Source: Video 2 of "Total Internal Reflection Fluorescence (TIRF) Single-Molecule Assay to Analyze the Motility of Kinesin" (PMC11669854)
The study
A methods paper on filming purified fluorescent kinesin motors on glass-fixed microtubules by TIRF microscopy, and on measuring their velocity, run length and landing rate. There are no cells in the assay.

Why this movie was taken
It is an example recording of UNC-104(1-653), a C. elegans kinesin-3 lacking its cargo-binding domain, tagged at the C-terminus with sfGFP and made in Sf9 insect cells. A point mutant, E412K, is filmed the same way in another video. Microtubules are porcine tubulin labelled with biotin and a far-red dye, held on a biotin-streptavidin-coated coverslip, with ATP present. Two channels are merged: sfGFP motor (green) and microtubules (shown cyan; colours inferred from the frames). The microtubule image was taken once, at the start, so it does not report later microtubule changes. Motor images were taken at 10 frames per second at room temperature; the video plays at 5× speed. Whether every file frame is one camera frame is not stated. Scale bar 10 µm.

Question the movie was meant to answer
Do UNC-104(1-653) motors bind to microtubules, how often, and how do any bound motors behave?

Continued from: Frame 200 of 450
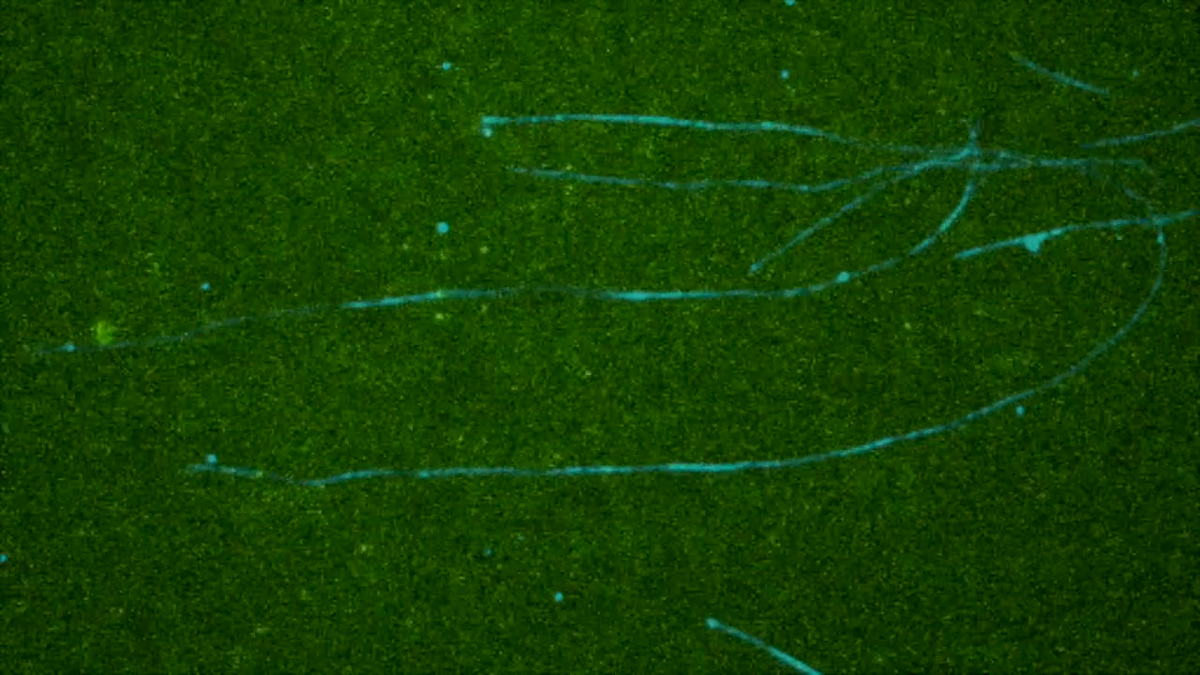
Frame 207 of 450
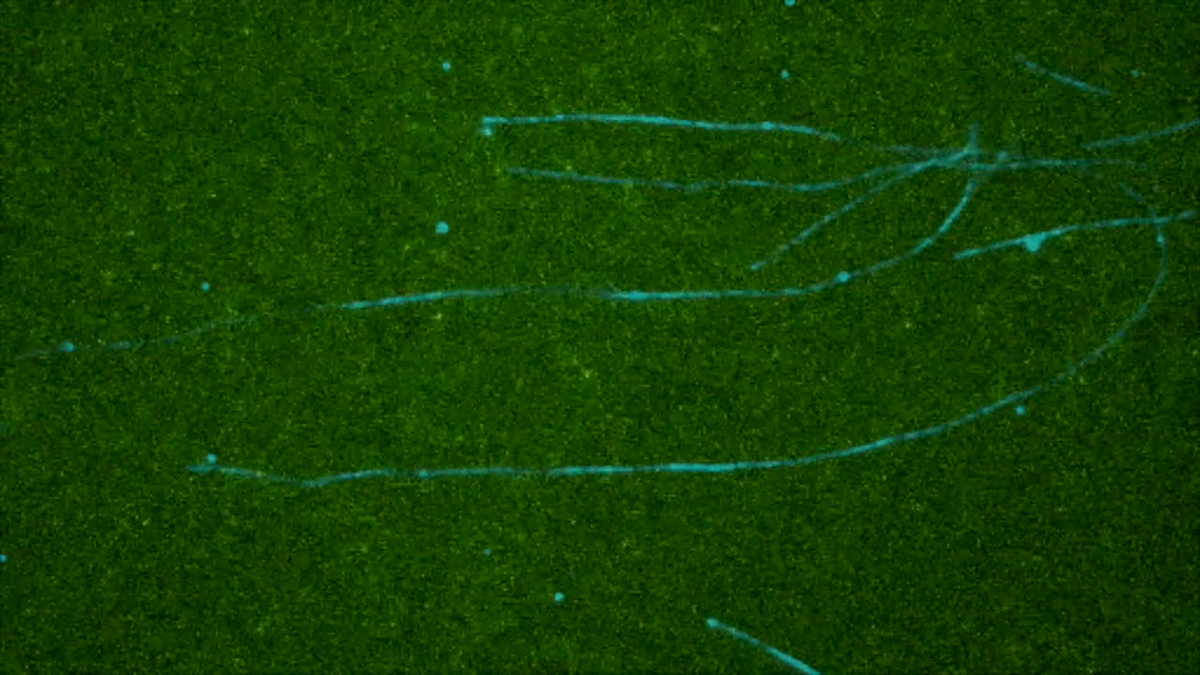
UNC-104(1-653) again holds and lets go without having walked. The motor near the lower microtubule's left end is still in place at frame 201, then is no longer distinct. If it was one molecule, it stayed about 29 frames without progress before release or bleaching. The visitor to the middle microtubule's brighter left section keeps its landing site throughout, and is fainter but still detectable at 207, ten frames after it landed. At walking pace it would have gone about 4 µm, so its heads are not stepping productively.

The broad sfGFP patch from frame 200 is gone by 201, so it did not attach stably. A fainter, diffuse patch appears just off the same microtubule at 203 and is absent by 205. Both probably reflect clustered motors drifting briefly through the thin TIRF-illuminated layer, possibly the same cluster twice. Spots on bare glass near the middle microtubule persist, making release plausible but not excluding bleaching. No directed run is visible in this interval.

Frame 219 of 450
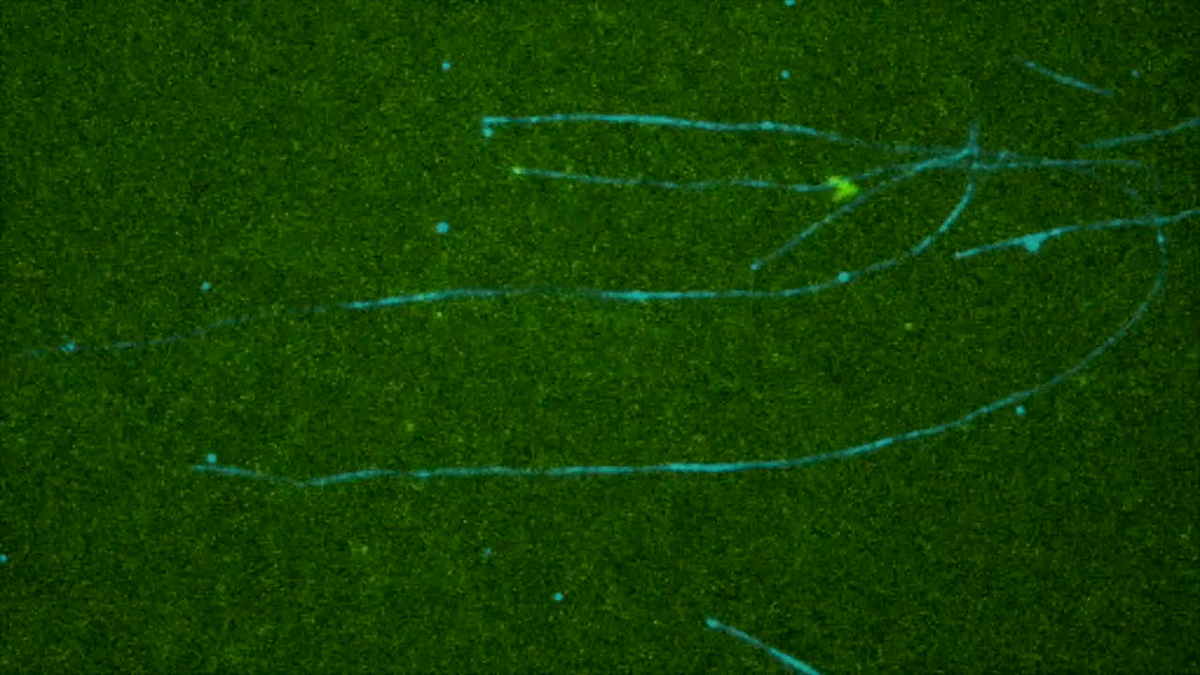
UNC-104(1-653) still makes only fleeting contacts with its tracks, but a much larger sfGFP body now reaches the second microtubule. A diffuse patch lies near the short branching microtubule at frame 215, is clearer beside it at 217, and is bright and irregular on the second microtubule near the branch by 219. It seems to cross bare glass rather than follow a filament, so if this is one object it is diffusing, not walking. It is probably an aggregate of many motors coming down into the TIRF-illuminated layer, like the patches at 200 and 203. Whether it binds the lattice or merely passes is not yet clear.

Single spots touch the right half of the lower microtubule at 209 and, several micrometres along, at 211; that jump is too fast for one kinesin-3, so these are probably separate brief visits. A new spot sits at the second microtubule's left end at 219, its fate open. No directed run is visible.

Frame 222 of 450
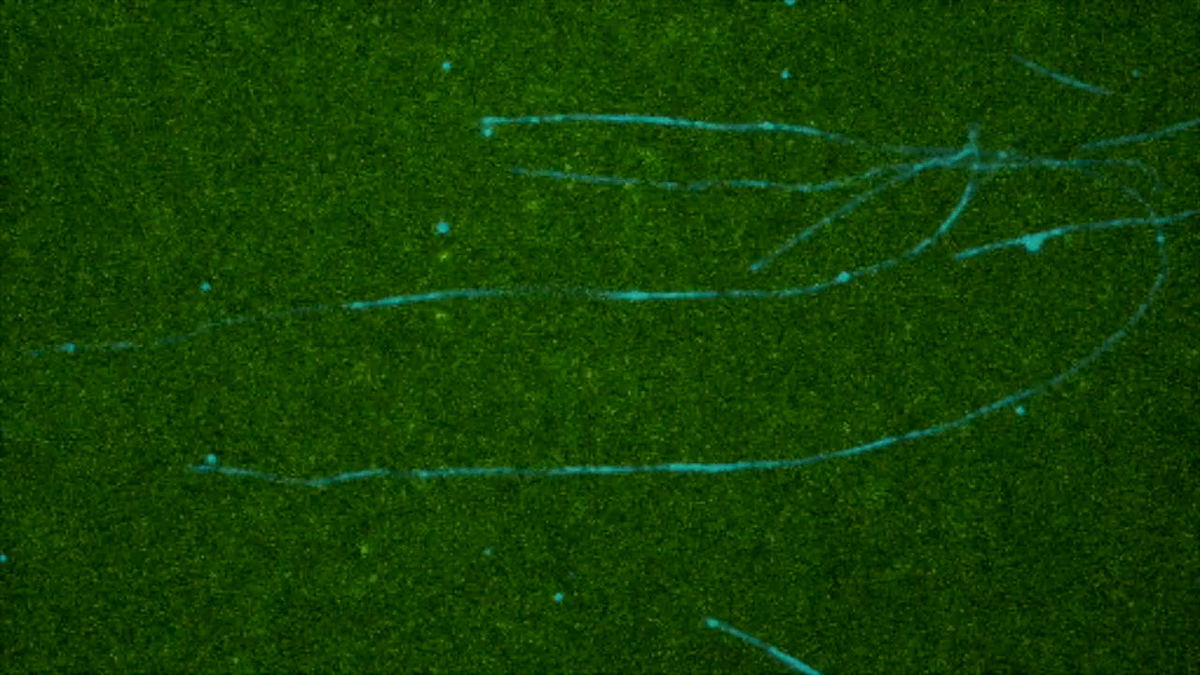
The large UNC-104(1-653) body does not hold on to the second microtubule: it is gone from the branch by frame 220. A dimmer, broken patch appears at 221 over bare glass between the short branch and the middle microtubule, then is lost by 222. If this is the same aggregate, it left the lattice sideways and drifted in and out of the TIRF-illuminated layer. That answers the open question from 219: it passed by or touched only briefly, and was not transported.

The motor at the second microtubule's left end shifts about 0.4 µm inward between 219 and 220, one frame's worth of the walking pace seen earlier, and is lost by 221. Two positions cannot prove a run. The other spot along that microtubule is the one stuck just off its axis since the start, not a new visitor, and it remains. The middle microtubule's brighter left section receives a brief spot that shifts about 0.4 µm at 219-220, again too short to classify.

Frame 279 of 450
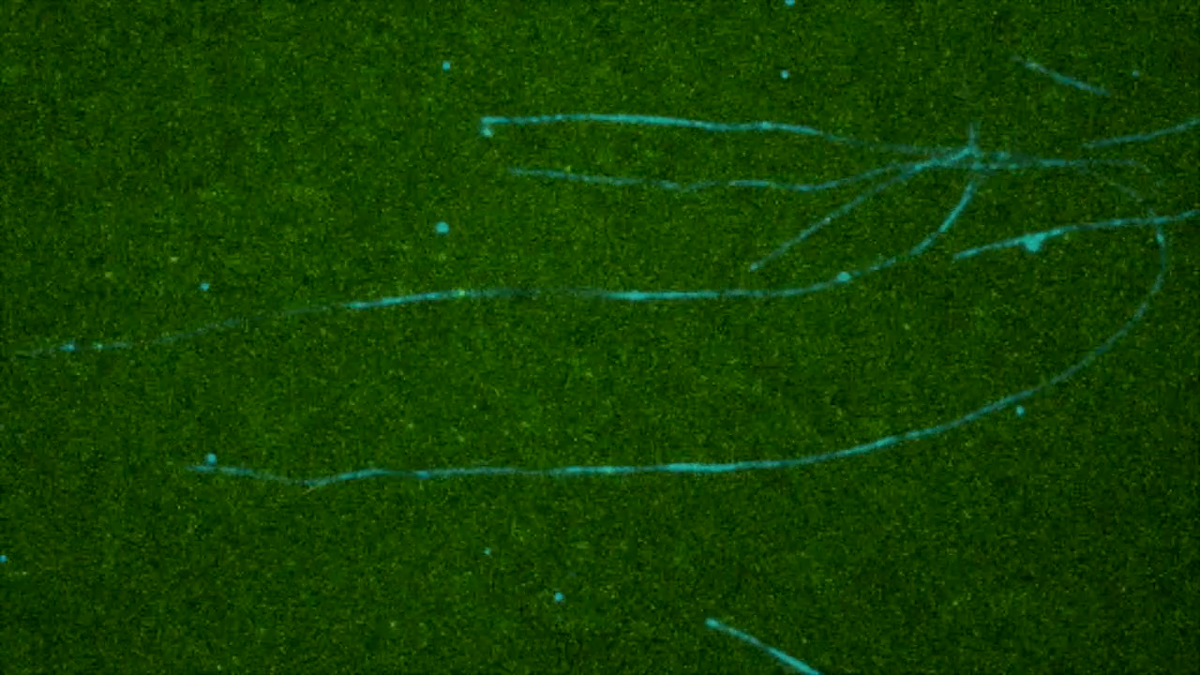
UNC-104(1-653) keeps visiting the lattice, mostly holding its place, with occasional runs. A motor grips one point on the short branching microtubule from frame 223 to about 249. If this is one molecule, it held for some 27 frames, long enough to walk about 10 µm at the pace of earlier runs. A spot near the branch at 251 lies on bare glass, so it is not a continued run. On the right, rising part of the middle microtubule a motor walks about 1.2 µm at 262-265, and on the lower one's left end another shifts about 0.6 µm at 238-240; both move the same way as earlier motors on those tracks. On the second microtubule a signal instead shifts one way and then back at 249-254, as a weakly held motor diffusing would.

The middle microtubule's brighter left section has a short-lived spot around 249-253 and, from 261, one farther along that keeps its place through 279. The gap between them favours separate landings.

The spot stuck just off the second microtubule is still lit, showing how long sfGFP can last here. The end clump brightens briefly at 260. Occupancy stays sparse.

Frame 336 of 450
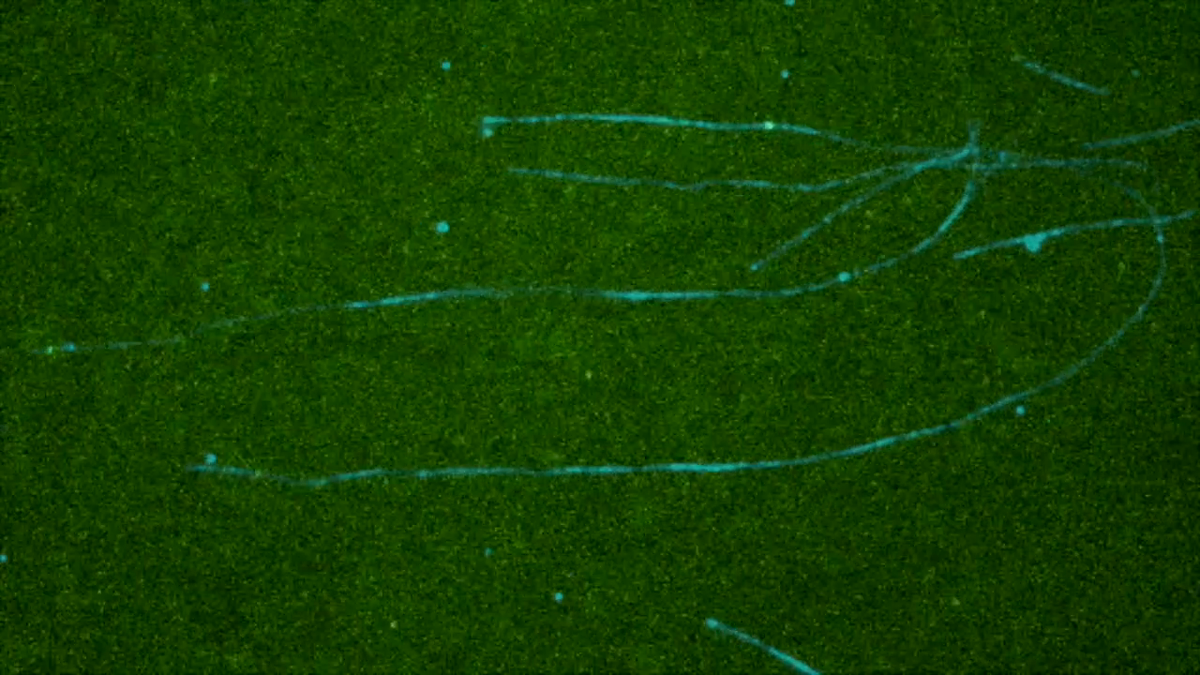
UNC-104(1-653) again mixes runs with long grips. A bright motor on the second microtubule moves about 0.6 µm toward the branch at frames 284-287, probably having landed a little behind at 283. One on the lower microtubule walks about 1.3 µm at 284-287, one on the middle's right half about 0.7 µm at 310-312, and one on the short branch about 1.9 µm from the junction toward its free end at 318-323. Motors on the lower and middle tracks keep the direction seen before, so each filament's polarity guides them.

Stationary contacts persist beside these. The motor on the middle microtubule's brighter left section holds from 261 to 298, then is lost. Another lands on the upper microtubule's right part at about 309 and is still there at 336. A third settles near the middle microtubule's far-left end at 322 and stays. Such dwells, each long enough for many micrometres of walking, suggest heads locked in a nonproductive state, though inactive protein would look alike.

The spot beside the second microtubule vanishes in one step at about 288, after shining since the start, which fits bleaching of a single molecule and shows that bleaching is slow compared with most lattice contacts.

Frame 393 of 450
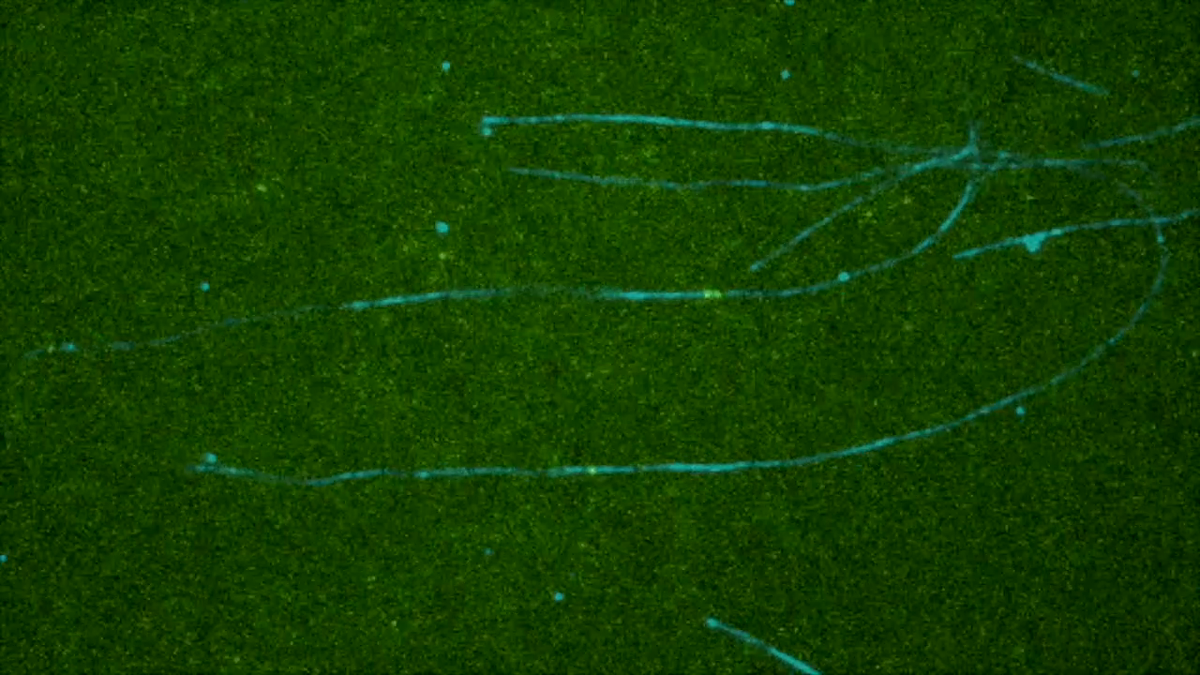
UNC-104(1-653) walks several times along the middle microtubule in this interval. Motors advance rightward about 1.6 µm on its brighter left section at frames 338-342, about 2 µm along its rising right part at 362-367, and over 2 µm from the left section at 367-371, faintly so at the end; another shifts about 0.6 µm at 364-366. All share one direction and gain about 0.4 µm per file frame, so these are directed runs by active, presumably paired motors, each soon ending in release or bleaching.

Other motors stay put. The one on the upper microtubule's right part is lost at about 350, after some 40 frames in place. On the lower microtubule a motor lands near mid-length at 374 and keeps its place through 393. The one near the middle microtubule's far-left end persists. On that microtubule's brighter right section a motor lands at 376 and holds; at 391 a second lands about 0.7 µm beside it, so the elongated signal at 393 is two neighbouring motors rather than one diffusing. Walking and gripping motors thus occupy the same filament, which argues against a blocked track or lack of ATP. A glass-stuck spot nearby still limits what immobility alone proves.

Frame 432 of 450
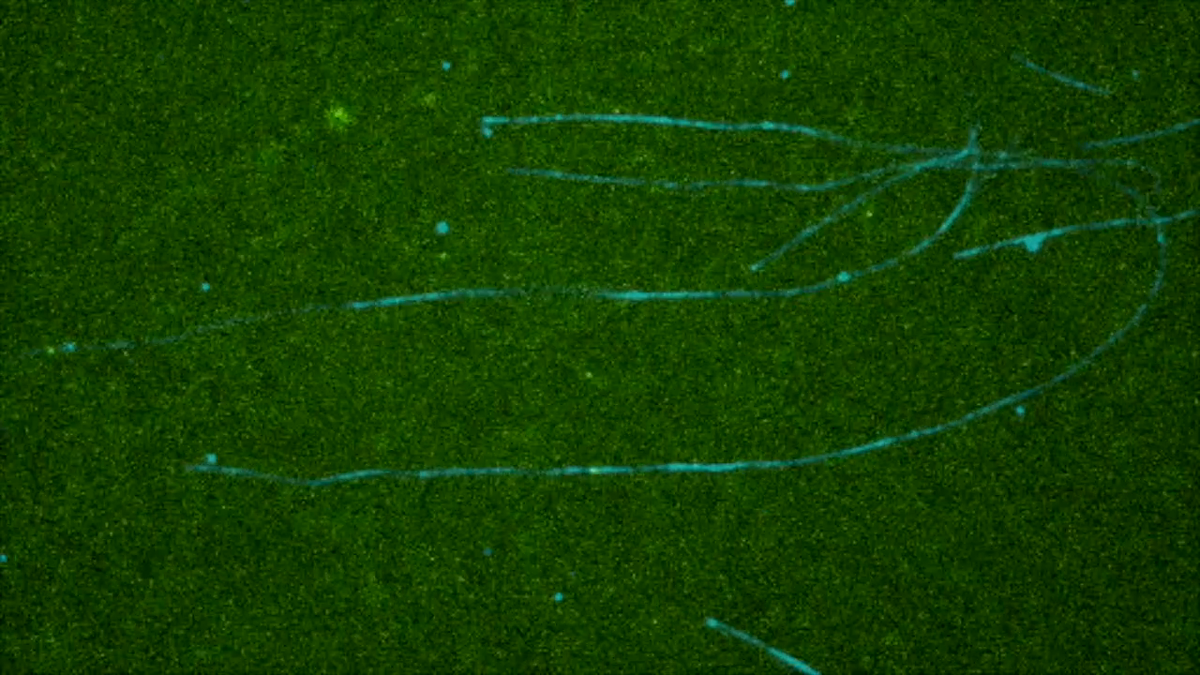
UNC-104(1-653) now shows several long stationary grips and no clear run. The motor near mid-length on the lower microtubule, bound since 374, is still at its site at frame 432. At the pace of the motors that walk, it could have covered over 20 µm. The motor near the middle microtubule's far-left end has held even longer, since 322. Of the neighbouring pair on that microtubule's brighter right section, the first is lost at about 398 and the second holds to 419. A further motor holds on the short branch at 399-406. Such dwells suggest a nonproductive bound state or partly denatured motors: molecules that walk here do so at once or after a short wait, then leave within a few frames.

Brief spots on the second and lower microtubules shift by no more than about 0.4 µm, too little to classify. The glass-stuck spot near the middle microtubule is still seen at 432, so some sfGFP signals can outlast these losses. At 432 a broad patch appears over bare glass beyond the upper microtubule's left end, probably another drifting aggregate.

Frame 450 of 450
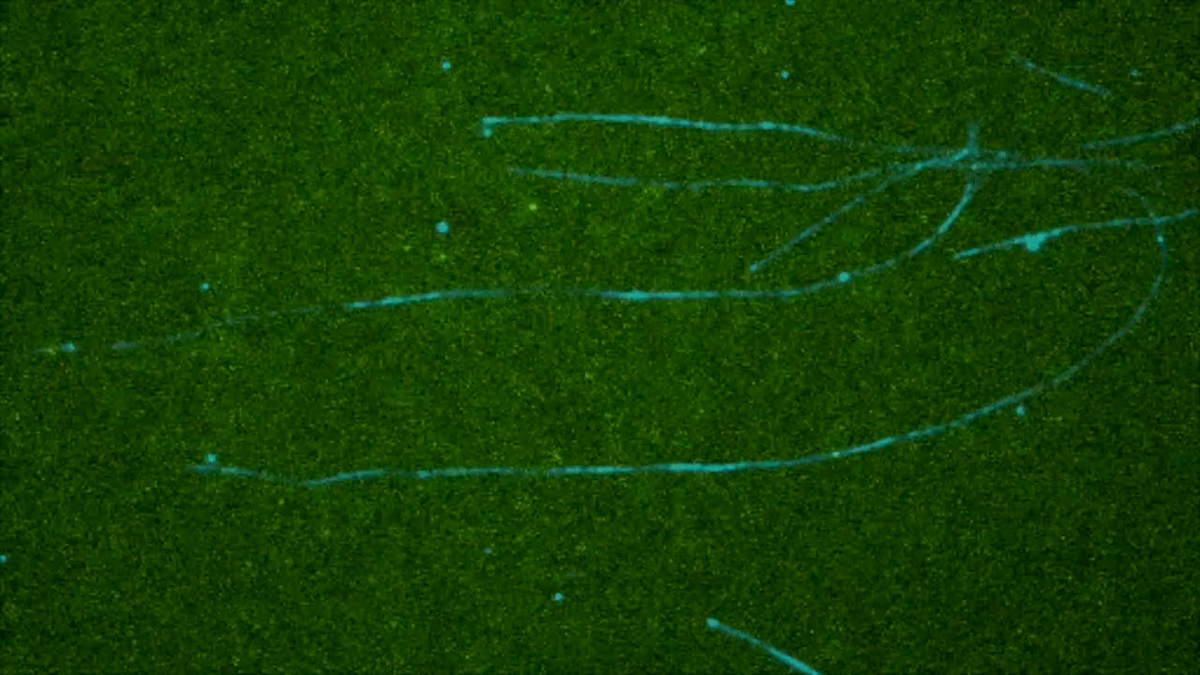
UNC-104(1-653) ends the recording sparsely bound, with gripping motors outlasting the walkers. The long-held motor near mid-length on the lower microtubule shifts once by about 0.4 µm at 436-437, is still detectable at 441 and is lost by 444, after nearly 70 frames almost in place. Another grips the upper microtubule's right part at 434-438, then goes. The motor near the middle microtubule's far-left end remains to the last frame, held without a real break since 322. The patch from 432 is gone by 435, as expected for a drifting aggregate. A new spot on the lower microtubule's right half appears only at 450.

Overall, these motors land occasionally. Most leave within a frame or two, some hold one site, and a minority walk a micrometre or two in the direction set by their track. From other work, this construct is mostly monomeric, with under 5% dimers, and makes a trace number of processive runs on brain microtubules [PMC10945585], so a small active fraction among autoinhibited monomers fits well. The movie does not itself show which molecules are dimers. Glass-stuck spots still persist, so not every stationary signal is microtubule binding.

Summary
Purified UNC-104(1-653) diffuses over tethered microtubules with ATP available. From other work, paired kinesin-3 heads step toward the plus end, while this construct is mostly autoinhibited monomer with under 5% dimers [PMC10945585]. Here the tracks stay sparsely occupied throughout, and bound motors behave in three ways.

Most contacts last only a frame or two. Some motors hold one site: frames 81-94 and 309-349 on the upper microtubule, 223-249 on the branch, 374-441 on the lower, and 322 to the end near the middle one's far-left end. A minority walk: 2.2 µm on the upper microtubule (51-56), 1.8 µm on the lower (113-117), and up to about 2 µm on the middle (338-342, 362-367). Broad patches, probably aggregates, drifted past at 200, 215-221 and 432 without being transported.

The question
UNC-104(1-653) does bind microtubules: several times more spots appear on the lattice than along parallel lines over bare glass. About 220 visits, counted above a detection threshold, fall on about 240 µm of track in 450 frames, including some noise and repeats. Seventeen moved steadily for 0.8 µm or more, typically about 1.3 µm and at most about 2.5 µm, against none or one along each bare-glass line. Movements on the upper, middle and lower filaments nearly all go one way, which marks them as directed. The clearest advance about 0.4 µm per file frame, similar to E412K and KIF1A(1-393)LZ in the companion movies. As KIF1A(1-393)LZ walks at 1.4 µm/s elsewhere [PMC9871336], file frames probably span more than 0.1 s, so speeds and dwells in seconds remain uncertain.

In the E412K movie the same count finds about 20 times more runs per micrometre, and longer ones. That fits autoinhibition limiting this construct, but motor concentrations in the two movies are not stated.

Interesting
1. Walking and gripping motors share the same filament within a few frames. Walkers may be rare dimers and grippers monomers or damaged protein. High confidence in the two behaviours, low in the cause. Test with bleaching-step counts on each class, and dwell times across ATP, ADP and AMP-PNP.

2. On the lower microtubule one motor waits about three frames and then walks about 2 µm (131-139). The wait could be release of inhibition, or a second motor joining to form a dimer. Low confidence. Test with two-colour motors, looking for a partner's arrival before each start.

3. A few bound motors shift forward and back (lower microtubule 188-195, second 249-254). This could be one-dimensional diffusion of monomers, or successive landings. Low to moderate confidence. Test with mean-squared displacement in ADP and ATP. The very long grip near the middle microtubule's far-left end could be a damaged motor or sticky glass; a motor-free sfGFP control would help.

